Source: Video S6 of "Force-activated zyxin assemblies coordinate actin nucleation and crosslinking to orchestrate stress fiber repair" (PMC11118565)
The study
The authors mix purified proteins on glass, without cells, to build actin bundles under myosin force, and test what zyxin, VASP (an actin polymerization factor) and ɑ-actinin (an actin crosslinker) do when bundles are damaged.

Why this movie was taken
It is a compilation, with title cards, of TIRF clips of non-contractile bundles (myosin VI fixed to the coverslip) and contractile ones (soluble myosin VI added as well, with ATP). In the ablation experiments, a 405 nm laser line is aimed across a bundle. Actin (30% ATTO 488) is cyan, zyxin-Halo:JF646 magenta and VASP-Halo:JF549 yellow; ɑ-actinin is present but unlabelled. The last clip stacks merge, zyxin, VASP and actin; its single channels are inverted, so darker means more signal. It has 100 nM zyxin, 50 nM VASP, 100 nM ɑ-actinin, 1 µM G-actin and 4 µM profilin. Ablation images were taken every 2 s. Scale bar 2 µm; clock in min:s. The layout and clock range of the earlier clips are not known here.

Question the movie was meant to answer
How do the bundles change over time with and without contraction, and what happens to actin, zyxin and VASP at damaged places?

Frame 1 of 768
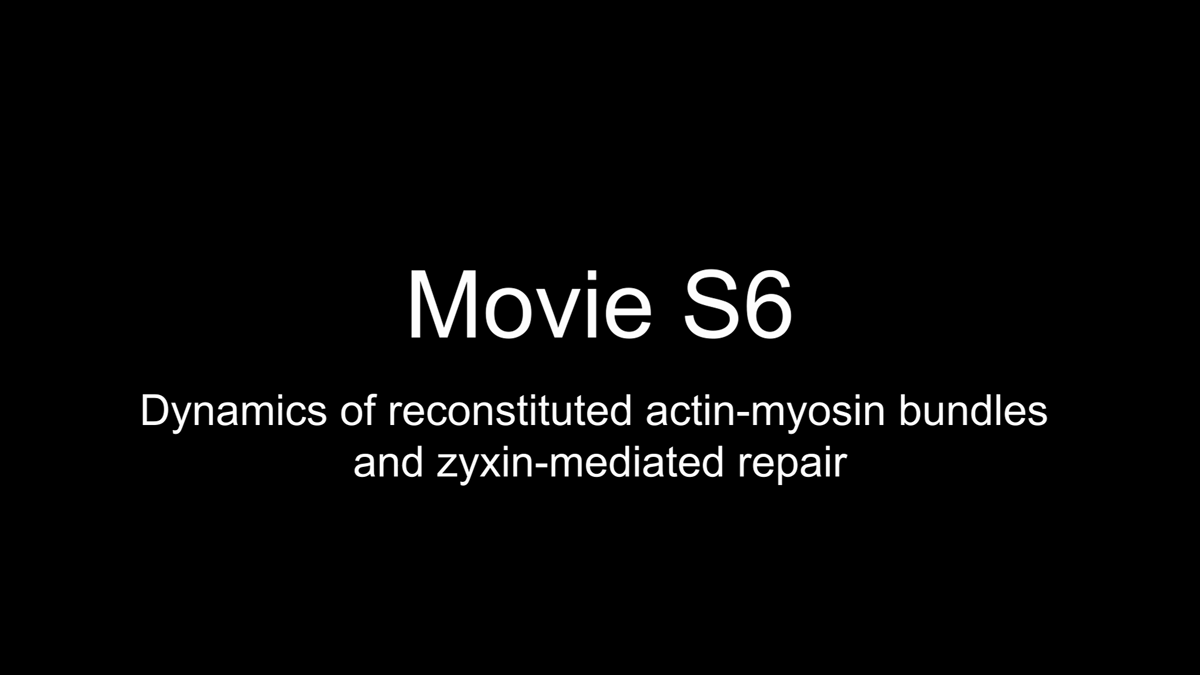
The system is a stripped-down stress fiber: actin filaments bundled by ɑ-actinin and held to glass by myosin VI, a motor that walks toward pointed ends. With only the fixed motor, the bundles are the non-contractile case. Soluble myosin VI with ATP should slide filaments past one another, so that the bundle contracts, comes under tension and may tear where it is weak.

In cells, zyxin gathers where stress fibers are overstretched and brings ɑ-actinin and VASP to the site (PMC3749209). Its LIM domains are thought to recognise strained actin filaments, and other parts of the protein bind VASP and ɑ-actinin. VASP can then elongate barbed ends from profilin-actin, while ɑ-actinin crosslinks filaments across the weak spot. With purified parts, the authors can ask whether these proteins are enough for repair without signalling or a cell around them. The laser cuts set the place and time of damage. Actin, zyxin and VASP are labelled, so their arrival can be compared; ɑ-actinin is described as unlabelled, so its part has to be inferred wherever it is not shown.

No bundle is in view yet, because this frame is a title card. Its phrase "zyxin-mediated repair" is the authors' conclusion. The clips will have to show whether zyxin and VASP reach damaged sites, and whether actin returns there.

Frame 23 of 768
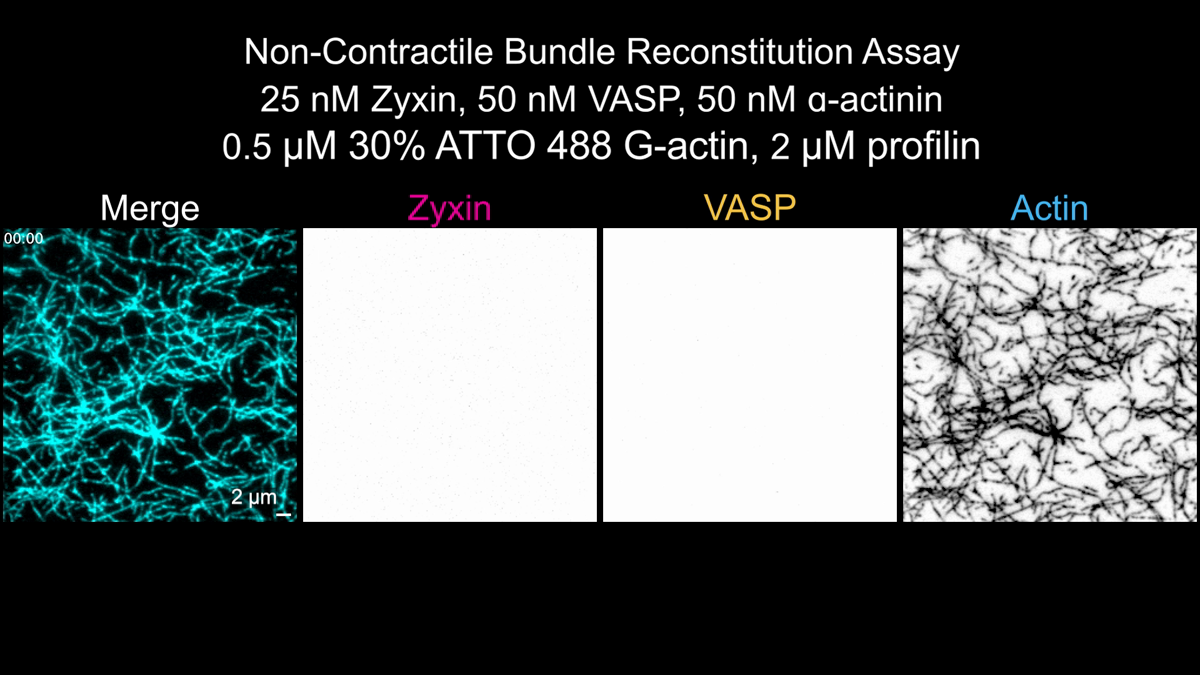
The non-contractile assay starts from a loose actin mesh that is not yet organised into long, uniform bundles. At 00:00 many filaments and thin strands cross at varied angles with open gaps between them, though some already gather into thicker strands and star-like nodes. These filaments were probably polymerised beforehand and caught by the fixed myosin VI, since 0.5 µM actin with a fourfold excess of profilin should nucleate few new ones. Profilin-actin can still feed free barbed ends, especially where VASP is present.

Zyxin and VASP have not measurably built up on this actin: zyxin shows only faint scattered specks that do not trace the filaments, and VASP is almost blank. The proteins may have just been added or not yet arrived. Zyxin may also find few strained sites on unpulled filaments. One time point cannot separate these, but it gives a baseline for later binding and bundling by ɑ-actinin, zyxin and VASP.

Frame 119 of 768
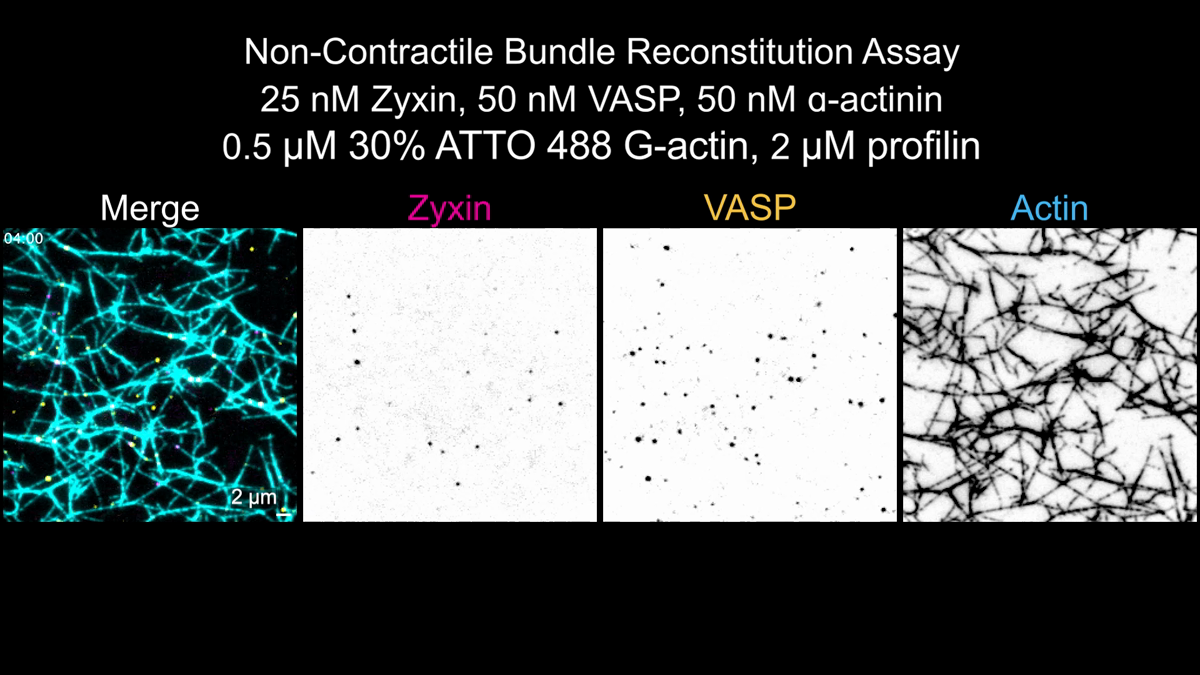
The actin mesh is coarsening into bundles mainly by rearranging the filaments it already has. Over four minutes the short, wavy filaments give way to straighter, thicker strands that meet at nodes, with wider empty gaps between them, while total actin signal stays almost level. Much of this reorganisation happens in the first 80 seconds or so, and slower merging follows. Unlabelled ɑ-actinin is probably zippering neighbouring filaments together, perhaps helped by VASP, which can also bundle actin. Crosslinked filaments are stiffer, which would explain the straightening without contractile force. Elongation from profilin-actin is probably a smaller part at this stage.

VASP lands within seconds: none is seen at 00:00, but about 90 spots are there by 00:09, which fits proteins that had only just been added. Its spots then fall to roughly half that number between about 01:20 and 02:45 and partly recover by 04:00, so early binding is not stable; exchange or loss to other surfaces could explain this. Zyxin spots are much rarer. Several coincide with VASP, and the brightest persists in place, consistent with their known binding. Neither protein coats the bundles, and some VASP spots lie off actin, so some may be clusters stuck to the glass. Zyxin's sparseness fits low strain, but its low concentration could also explain it.

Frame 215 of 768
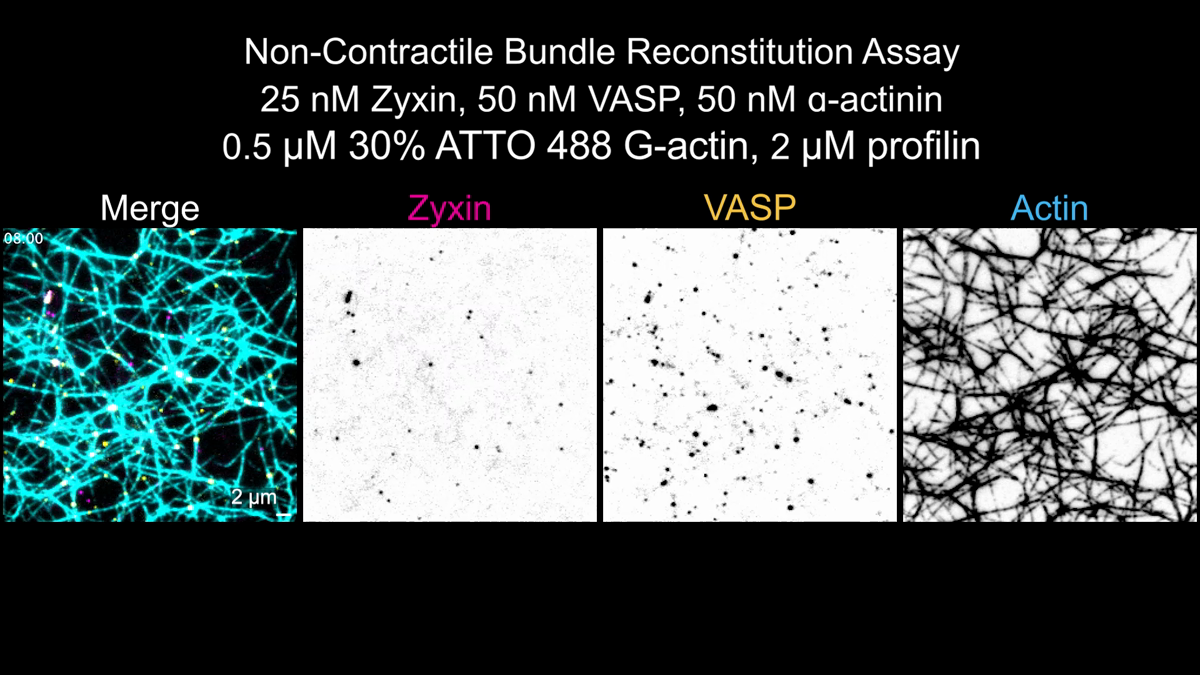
The non-contractile network is now gaining actin as well as rearranging it. Between 04:00 and 08:00 strands lengthen and multiply, spanning gaps that had been open, while the main nodes stay roughly in place. Elongation from profilin-actin, probably helped by VASP at barbed ends, would explain this, although filaments landing from solution could add to it. New filaments joining existing strands, presumably through ɑ-actinin, would thicken the bundles. Without soluble myosin VI, the mesh does not collapse toward its nodes.

VASP builds up gradually: its spots become more numerous and several grow larger, many of them on bundles or nodes. Zyxin stays sparse even though there is far more actin to bind, so filament supply alone does not recruit it, as expected if strain is low. The exception is an elongated zyxin cluster that appears by 04:39 and then gains VASP, fitting direct binding between them. It sits largely beside the thick bundles and appeared abruptly, so it may be an aggregate that settled on the glass.

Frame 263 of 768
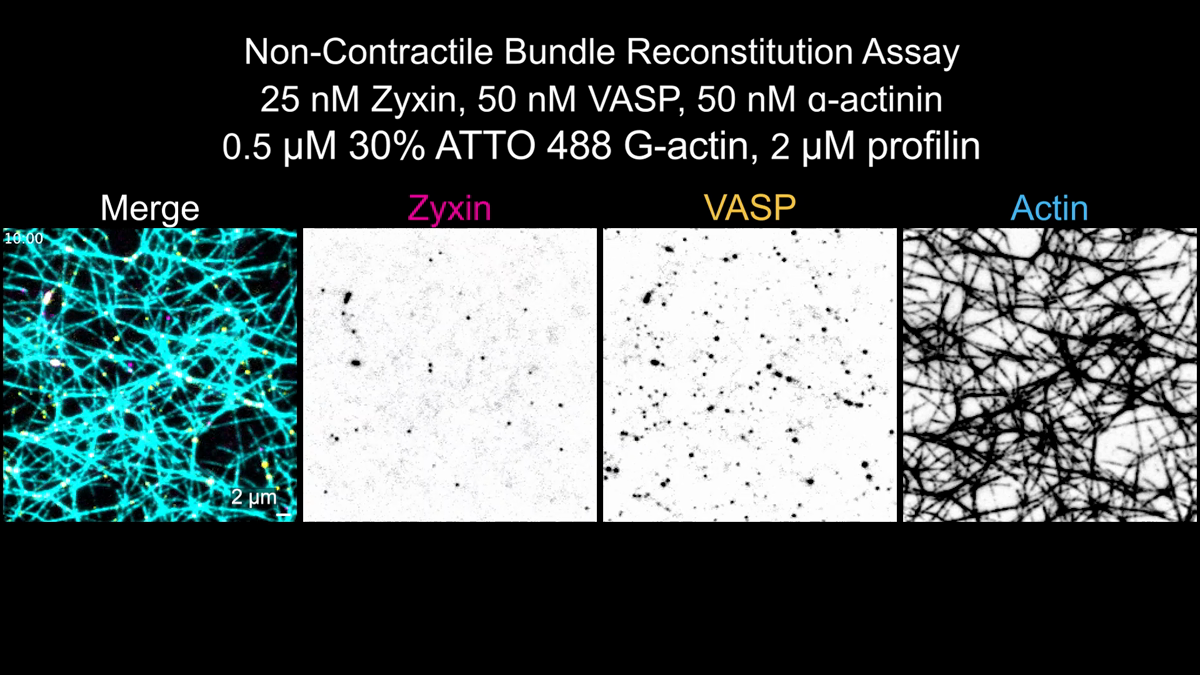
The non-contractile network is settling into a crosslinked mesh that changes only slowly. Between 08:00 and 10:00 the main nodes and thick bundles hold their places while strands between them become somewhat denser (actin signal up by about a tenth), probably through continued elongation and side-by-side capture of filaments by ɑ-actinin. Thin strands still shift in the largest gap, so loosely held filaments can move and join neighbours. The thick bundles are probably locked by crosslinks and by the fixed myosin VI. The mesh as a whole does not pull inward.

VASP still rises, but only about as much as actin, so its binding now seems to keep pace with the filaments on offer. Individual spots come and go or change size, including a large central one that fades, which suggests exchange or detachment. Zyxin still does not spread along the bundles: a few spots flicker, while its two brightest clusters persist with VASP. Ten minutes of bundling has therefore not been enough to recruit zyxin broadly, consistent with low strain, though at 25 nM weak binding could be missed.

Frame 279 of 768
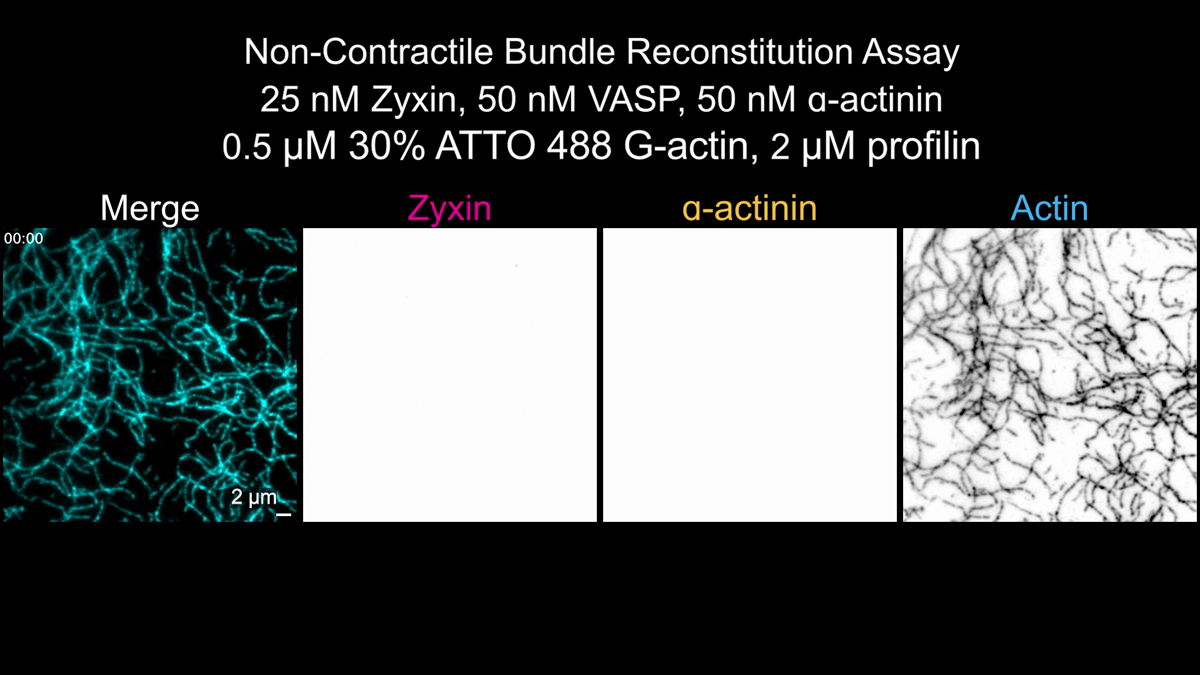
A second non-contractile run starts here at 00:00, so the sparser actin is a fresh sample and not the earlier mesh falling apart. The protein mixture is the same, but α-actinin now carries the visible label in place of VASP. Its role can therefore be tested directly in this clip, while VASP, though present, must be inferred.

The filaments are mostly thin, wavy and loosely tangled, with short pieces and only a few denser strands and star-like junctions. Many stay sharply curved, probably because the fixed myosin VI pins them at several points before crosslinks can straighten them.

Neither α-actinin nor zyxin detectably marks the actin, even where filaments already cross or overlap. As in the first run, the proteins may have only just been added. If α-actinin drives the zippering I proposed, it should appear along strands as they straighten and thicken, whereas zyxin should stay sparse without tension.

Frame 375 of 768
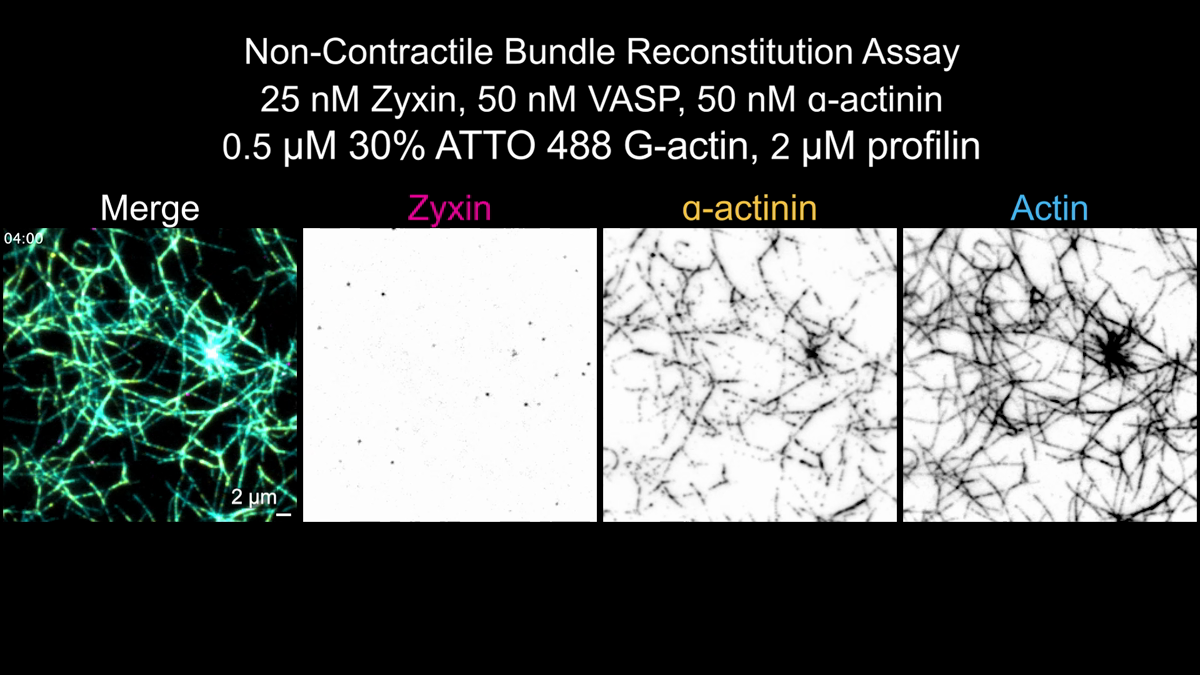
Α-Actinin now decorates the actin as it bundles, supporting the zippering I inferred in the first run. It appears as sparse dots by 00:15, is dense along the filaments by 00:42, and builds into broken lines by 04:00. Meanwhile the wavy filaments become straighter, thicker strands that join at branched nodes, with most of the straightening early. In these first 100 seconds total actin signal falls slightly while α-actinin climbs, so the early bundling is rearrangement and crosslinking more than growth. α-Actinin is patchy and strongest on thick strands, which fits a crosslinker held best where it can bridge two filaments, although more actin also offers more binding sites.

Actin is clearly added after about 02:00, most strikingly in a dense aster whose core brightens from the first minute and spreads into a star. A bright zyxin spot sits at this core from about 01:42 and is there at most later time points, far more often than at equally dense actin elsewhere. The aster is therefore probably seeded by a zyxin cluster that holds VASP and its barbed ends, although VASP is unseen and zyxin could have bound a core that was already forming. The core is rich in actin relative to α-actinin, so elongation there probably outpaces crosslinking.

Elsewhere zyxin remains a few changing spots and does not follow α-actinin along the bundles. Crosslinked actin and bound α-actinin are therefore not enough to recruit it broadly here, as expected without tension.

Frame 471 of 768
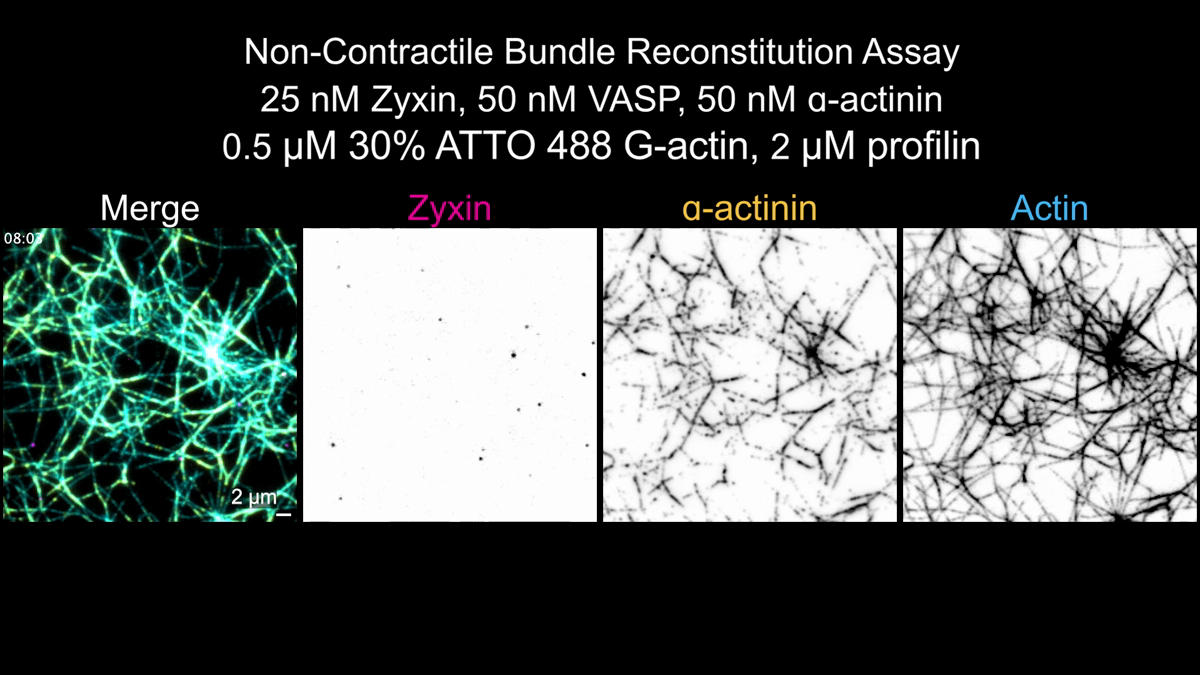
The crosslinked network is now held in place while its actin keeps growing. Between 04:00 and 08:03 the main bundles and nodes barely move, but thin filaments lengthen and multiply across the gaps and the aster sends out a denser, longer fringe. Total actin signal rises by about 30%. The change is gradual, as expected from steady elongation by profilin-actin, with filament capture also possible.

α-Actinin rises by about a quarter, so overall crosslinking nearly keeps pace with growth. It strengthens most in the aster and on some thick bundles, within the same patchy pattern, while the newer thin strands carry only scattered dots. The added crosslinker thus goes mainly where filaments are already close together, probably because single filaments offer it few places to bridge. Bleaching could hide some of the gain.

Most zyxin spots appear and vanish between time points without building up on bundles, suggesting brief binding or surface landings. The exception is the spot at the aster core, which fluctuates but keeps returning to the same place, as expected for a persistent cluster that goes on feeding filament growth there. More actin, with α-actinin bound, still does not recruit zyxin broadly, and the network still does not contract.

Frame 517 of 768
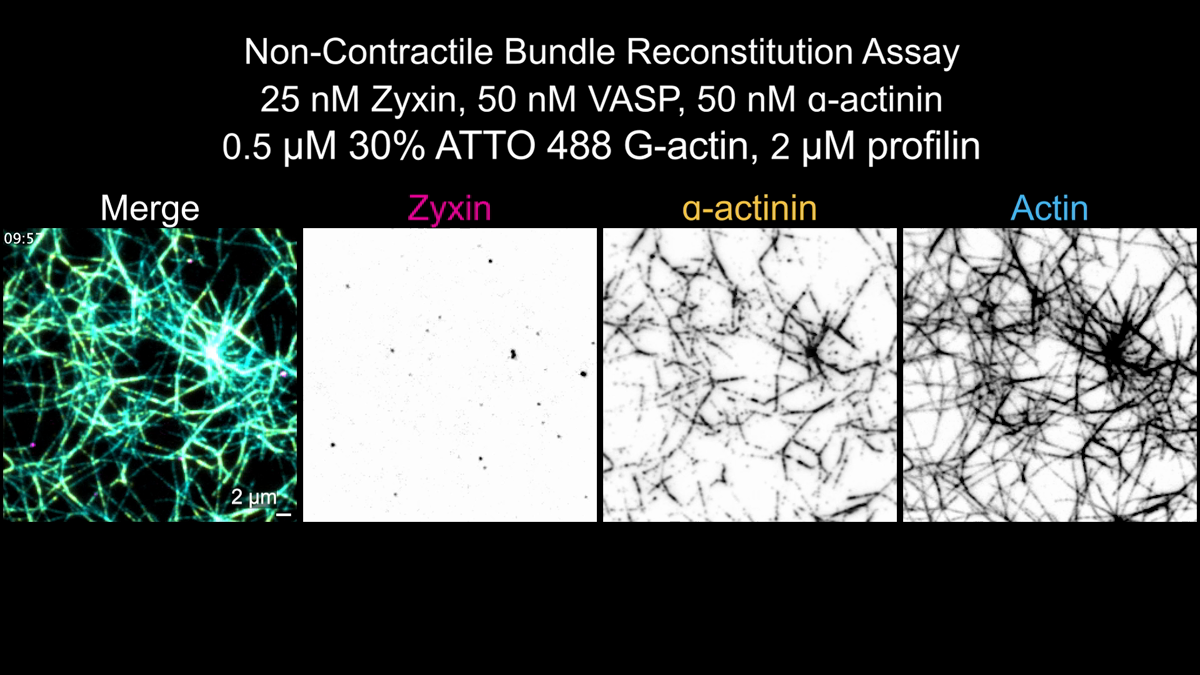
The crosslinked network is close to a steady arrangement. Between 08:03 and 09:57 the nodes, thick bundles and aster stay in place, with only slight further filling by thin filaments: actin and α-actinin each rise by less than a tenth. Elongation has probably slowed as free actin is used up, although late growth could also be hard to see in an already dense mesh. α-Actinin keeps almost the same patchy pattern, so its crosslinks probably hold the bundle layout even if individual molecules exchange.

Most zyxin spots still come and go, but a few recur at fixed places. The one at the aster core is present nearly throughout and is stronger at 09:57, which would fit zyxin bound to a VASP cluster there, though VASP is unlabelled and a trapped aggregate is possible. Another stays largely off the actin, probably stuck to glass. Zyxin still does not spread along the α-actinin-rich bundles. Both non-contractile runs thus give the same low-zyxin baseline for comparison with contractile bundles.

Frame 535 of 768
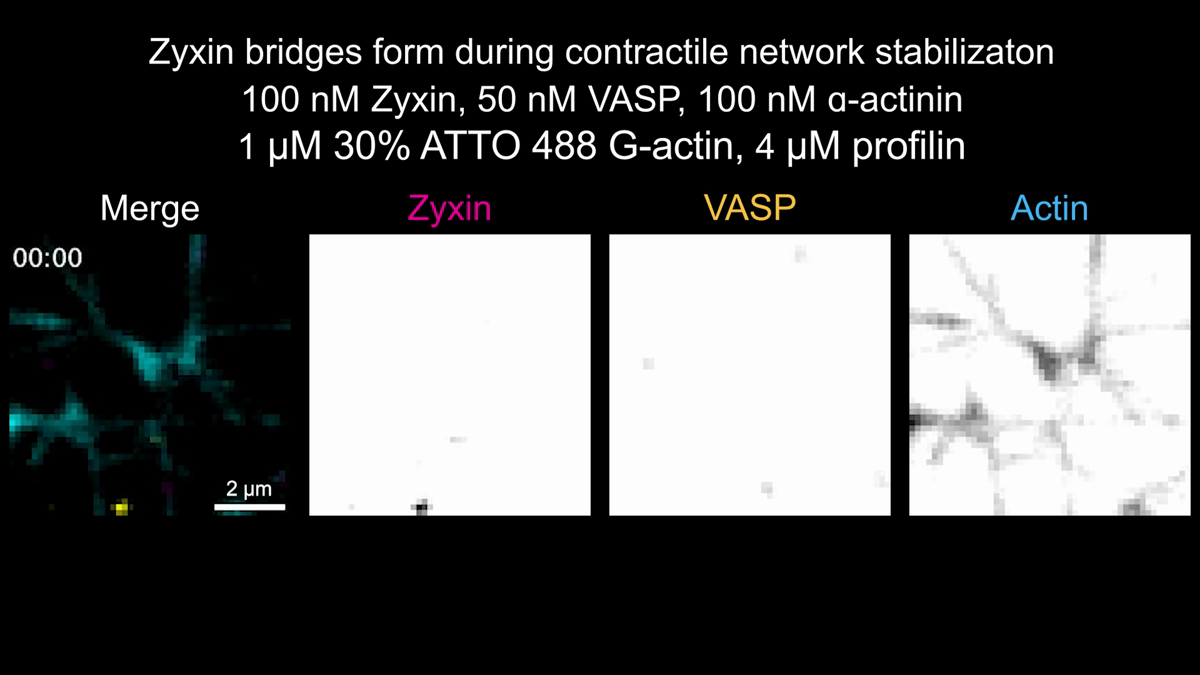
The system is now a contractile network under myosin VI. At 00:00 actin is gathered into a few dense nodes with thin strands radiating from them, and wide gaps separate the nodes. Soluble myosin VI probably pulls filaments into such foci, but asters also formed without it, so contraction has to be shown by nodes drawing together or strands tearing.

Zyxin and VASP have not accumulated on the nodes or strands; only isolated spots are present, one of them strong. The merge and the single panels disagree about which protein this spot contains, so the two labels may be swapped and I cannot assign it firmly.

The title's "zyxin bridges" is the authors' reading: zyxin should appear along strands joining pulled nodes, presumably where filaments are strained. Zyxin is also four times more concentrated than before, and actin, profilin and α-actinin are doubled, so more zyxin binding would not by itself prove an effect of tension.

